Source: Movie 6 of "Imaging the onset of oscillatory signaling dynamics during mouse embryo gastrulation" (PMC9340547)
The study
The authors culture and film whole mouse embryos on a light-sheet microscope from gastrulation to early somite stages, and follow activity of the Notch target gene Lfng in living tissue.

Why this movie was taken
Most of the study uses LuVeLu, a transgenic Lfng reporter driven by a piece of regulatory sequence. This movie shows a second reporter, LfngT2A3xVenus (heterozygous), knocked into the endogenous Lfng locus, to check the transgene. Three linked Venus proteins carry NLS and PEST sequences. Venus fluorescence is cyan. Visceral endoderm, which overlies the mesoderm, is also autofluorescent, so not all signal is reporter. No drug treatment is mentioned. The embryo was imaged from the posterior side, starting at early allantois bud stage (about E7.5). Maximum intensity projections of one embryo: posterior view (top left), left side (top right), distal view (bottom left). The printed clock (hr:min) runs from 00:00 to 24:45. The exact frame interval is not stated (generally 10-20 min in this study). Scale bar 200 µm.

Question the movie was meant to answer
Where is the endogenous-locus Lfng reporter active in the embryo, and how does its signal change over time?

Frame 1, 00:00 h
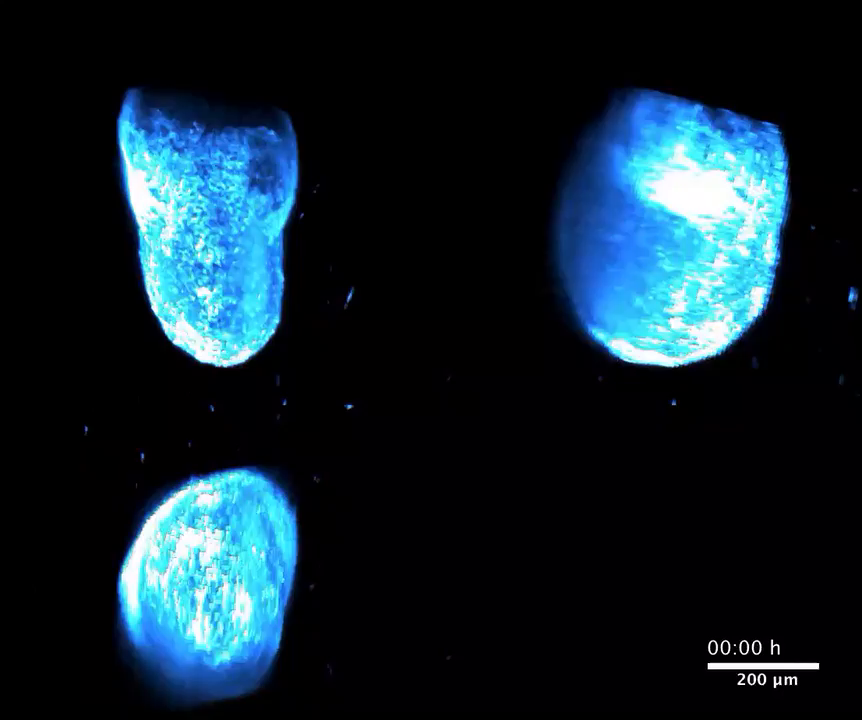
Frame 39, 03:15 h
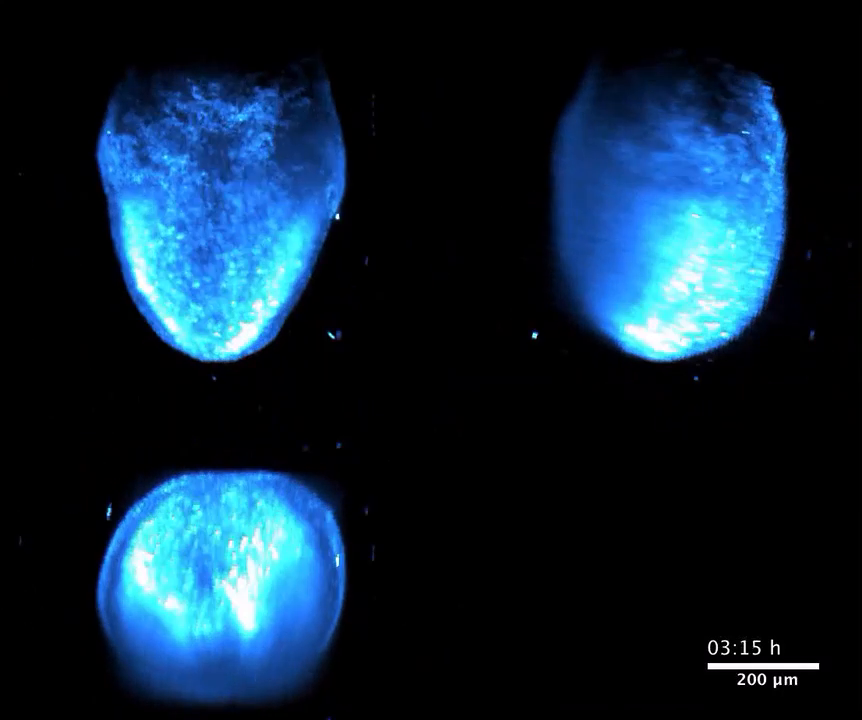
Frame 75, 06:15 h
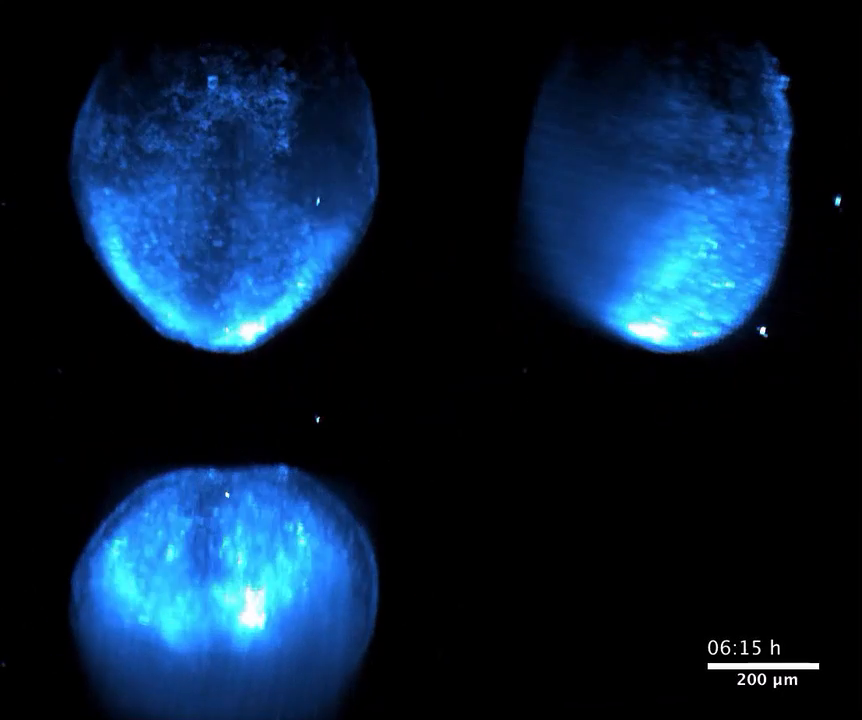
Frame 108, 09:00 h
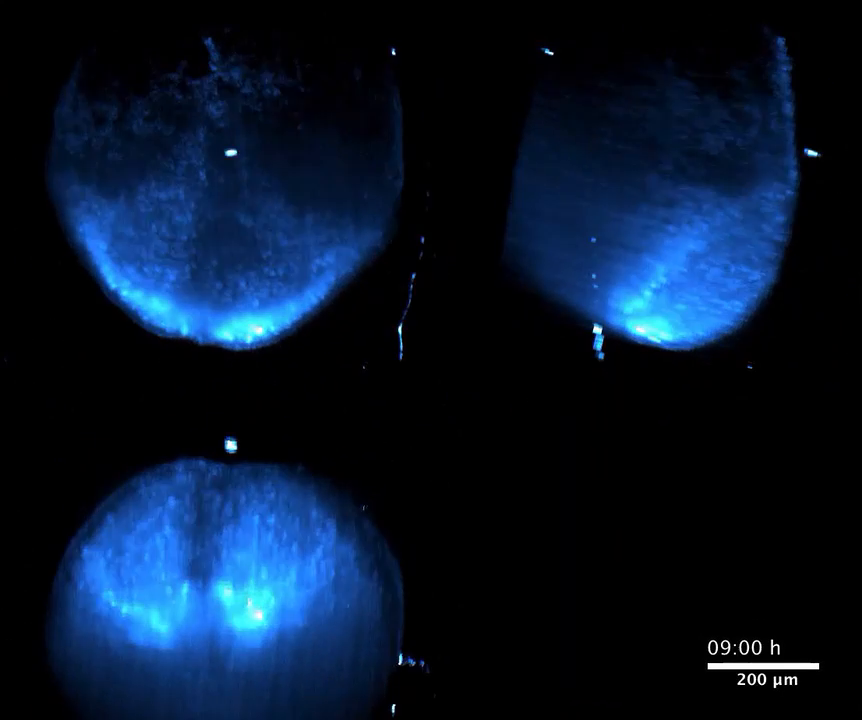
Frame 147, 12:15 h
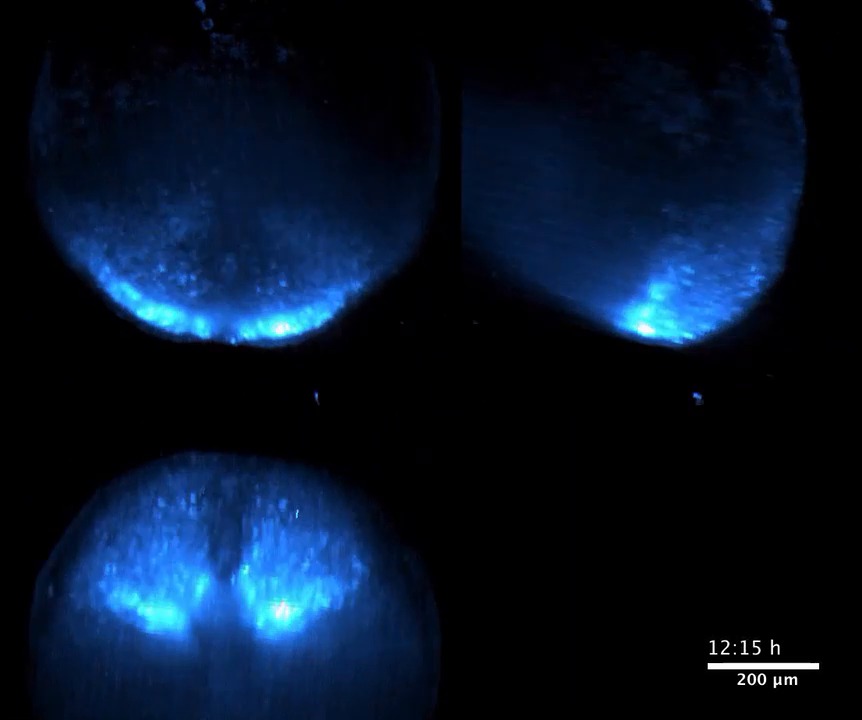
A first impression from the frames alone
A one-sided right focus brightens about midway between the broad pulse and the first paired band, so it could be an early localised cycle. In the frames, a compact spot at the distal end of the right wing is already intense at 02:45-03:30. It stays intense while the rest of both wings dims, brightens slightly at about 05:00-06:00, and blurs by about 07:45. A bright spot is back in a similar place at 09:00. The left never shows an equal focus. The broad maximum (about 03:00), this brightening (about 06:00) and the first paired band (about 09:00) are roughly 3 h apart, close to the spacing of the next bands. Inference: pulsing may begin in a small group of right anterior paraxial cells before both sides join, and the supposedly single broad pulse may hide one more cycle. Residual tilt, cell crowding or a few persistently bright cells could give the same appearance.

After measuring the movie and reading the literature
One-sided Lfng spot lingers after the pulse
In one mouse embryo a small patch of right-side mesoderm stays bright for about four hours around and after a broad burst of Lfng reporter and flares slightly once, but neither of the two other embryos where this could be measured shows a one-sided extra cycle, and the cause of the flare is untested.

The tests that would decide this, nuclear tracks, depth correction and a density marker, cannot be run on these projections. What follows separates what is seen from what is inferred.

Seen, in 1 of 1 knock-in embryo: before somites form, a patch at the anterior end of the right wing stays in nearly one place from about 03:15 to 07:00. It dims slightly by 04:45, brightens at 06:00, fades by 07:45 and returns near 09:30. Because the display is clipped, near-white area is the better measure: 508, 134, 413 and 0 pixels at 03:15, 04:45, 06:00 and 07:30. The left counterpart is dimmer and plateaus, with a small peak at the same time.

Does pulsing start in this right group? A one-sided extra cycle was found in 0 of 2 other embryos where it could be measured. Movie 12, the least clipped, has a brighter right anterior end too, yet both sides show a pulse, a trough and the first wave together, with no peak between. Two dim edge boxes in an earlier pass did show extra bumps; they did not recur in better placed boxes. In Movie 7 the longer-lasting patch is on the left, and the right overtakes at about 8 h. Movie 5 is brighter on the left. Thus the brighter side is not fixed, which meets one of the reader's own refutation conditions.

The rise at 06:00 is small. Endoderm and side-view haze rose 5-6% at that time, the distal focus 6%, and left-lateral mesoderm had equally large residuals earlier. But posterior mesoderm did not rise, and the focus was the strongest mesoderm residual at 06:00, so gain flicker is not a full explanation.

My preferred reading, at about 60%, is a persistent bright patch on the decaying pulse with a local fluctuation. Evidence against it: this patch already peaked on time at 03:15, so a late pulse explains its persistence but not the second rise. Wave 1 near 07:00-07:15 in posterior tissue, as the paper's 267 min predicts, could reach the anterior end near 09:30; that is inference.

The paper plots this embryo in Fig. S5B,C, with a brighter right distal side it does not discuss, and Fig. 2F shows a similar one-sided tail.

A weak hidden cycle, not confined to the right, stays open at about 12-15%: the pulse-to-wave gap is nearly two periods, and Movie 7 has faint shoulders. Raw three-dimensional traces from several embryos would settle it.

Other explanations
1. Real weak cycle hidden in the falling pulse, on one or both sides (about 15%). For: dip and second rise on the right, small coincident left peak at 06:00 (+2.1%), bilateral shoulders at about 4 h and a proximal plateau at 2.4-3.2 h in Movie 7. Posterior boxes in Movie 6 also have a small bump near 04:30-05:00 before wave 1 at 07:00-07:15. Against: no intermediate peak in Movie 12 anterior or proximal boxes; focus peaks are unevenly spaced (2.75, 3.5, 2.25 h); haze and endoderm also give detrended peaks.
2. Optical change as main cause of the rise: tilt, depth, registration, illumination (about 15%). For: visible tilt early in the movie, deep anterior tissue, endoderm and side-view haze up 5-6%. Against: posterior mesoderm +0.1%, distal haze +1.0%. Tilt itself not measured.
3. Bright nuclei moving or crowding into one spot (about 8%; may contribute to the best explanation). For: streak at 03:00, compact by 06:00. Not testable without tracks.
4. Fixed left-right biology (about 2%). Against: brighter side differs in 3 of 3 other movies measured (two left, one right).

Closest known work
PMC9340547 (source; opened, passages and figures): same embryo, pulse, then waves, and a kymograph with a brighter right distal side. Left as new: only the description of a persistent right focus with a small rise at 06:00 in this one embryo.
PMC2776510 (opened, keyword passages only): Lfng and Hes7 function during somitogenesis; the passages returned held nothing on pre-somite pulsing.
Not opened, search result only: PMC11831138 (asymmetric cell flows in chick gastrulation; no Lfng in the opening), PMC2427182 and PMC5992533 (Tbx6 and mouse left-right patterning).
Four searches found no report of a one-sided first Lfng cycle; absence in those results is weak evidence.

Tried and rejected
- Duplicate or spliced frames: rejected, distinct 15-min frames.
- Clipping alone: rejected, clipped area falls to 134 px then rises to 413.
- Uniform gain flicker: rejected as sole cause, posterior mesoderm +0.1%.
- Detrended peaks as proof of a clock: rejected; haze and endoderm give peaks too, and 11:45 is a whole-image jump of about 12%.
- Movie 12, first boxes: two anterior boxes missed the tissue and read zero. Two dim boxes near the tissue edge gave extra detrended peaks, left at -0.7 h (20%) and right at -1.5 and -0.5 h, which would go against my reading. They were at low signal and did not recur in the better placed boxes of a check, which I used, but the boxes were fixed and not tracked.
- Movie 5 and 7 maxima are clipped near 250-255, so left-right differences there are lower bounds and small dips could be missed.

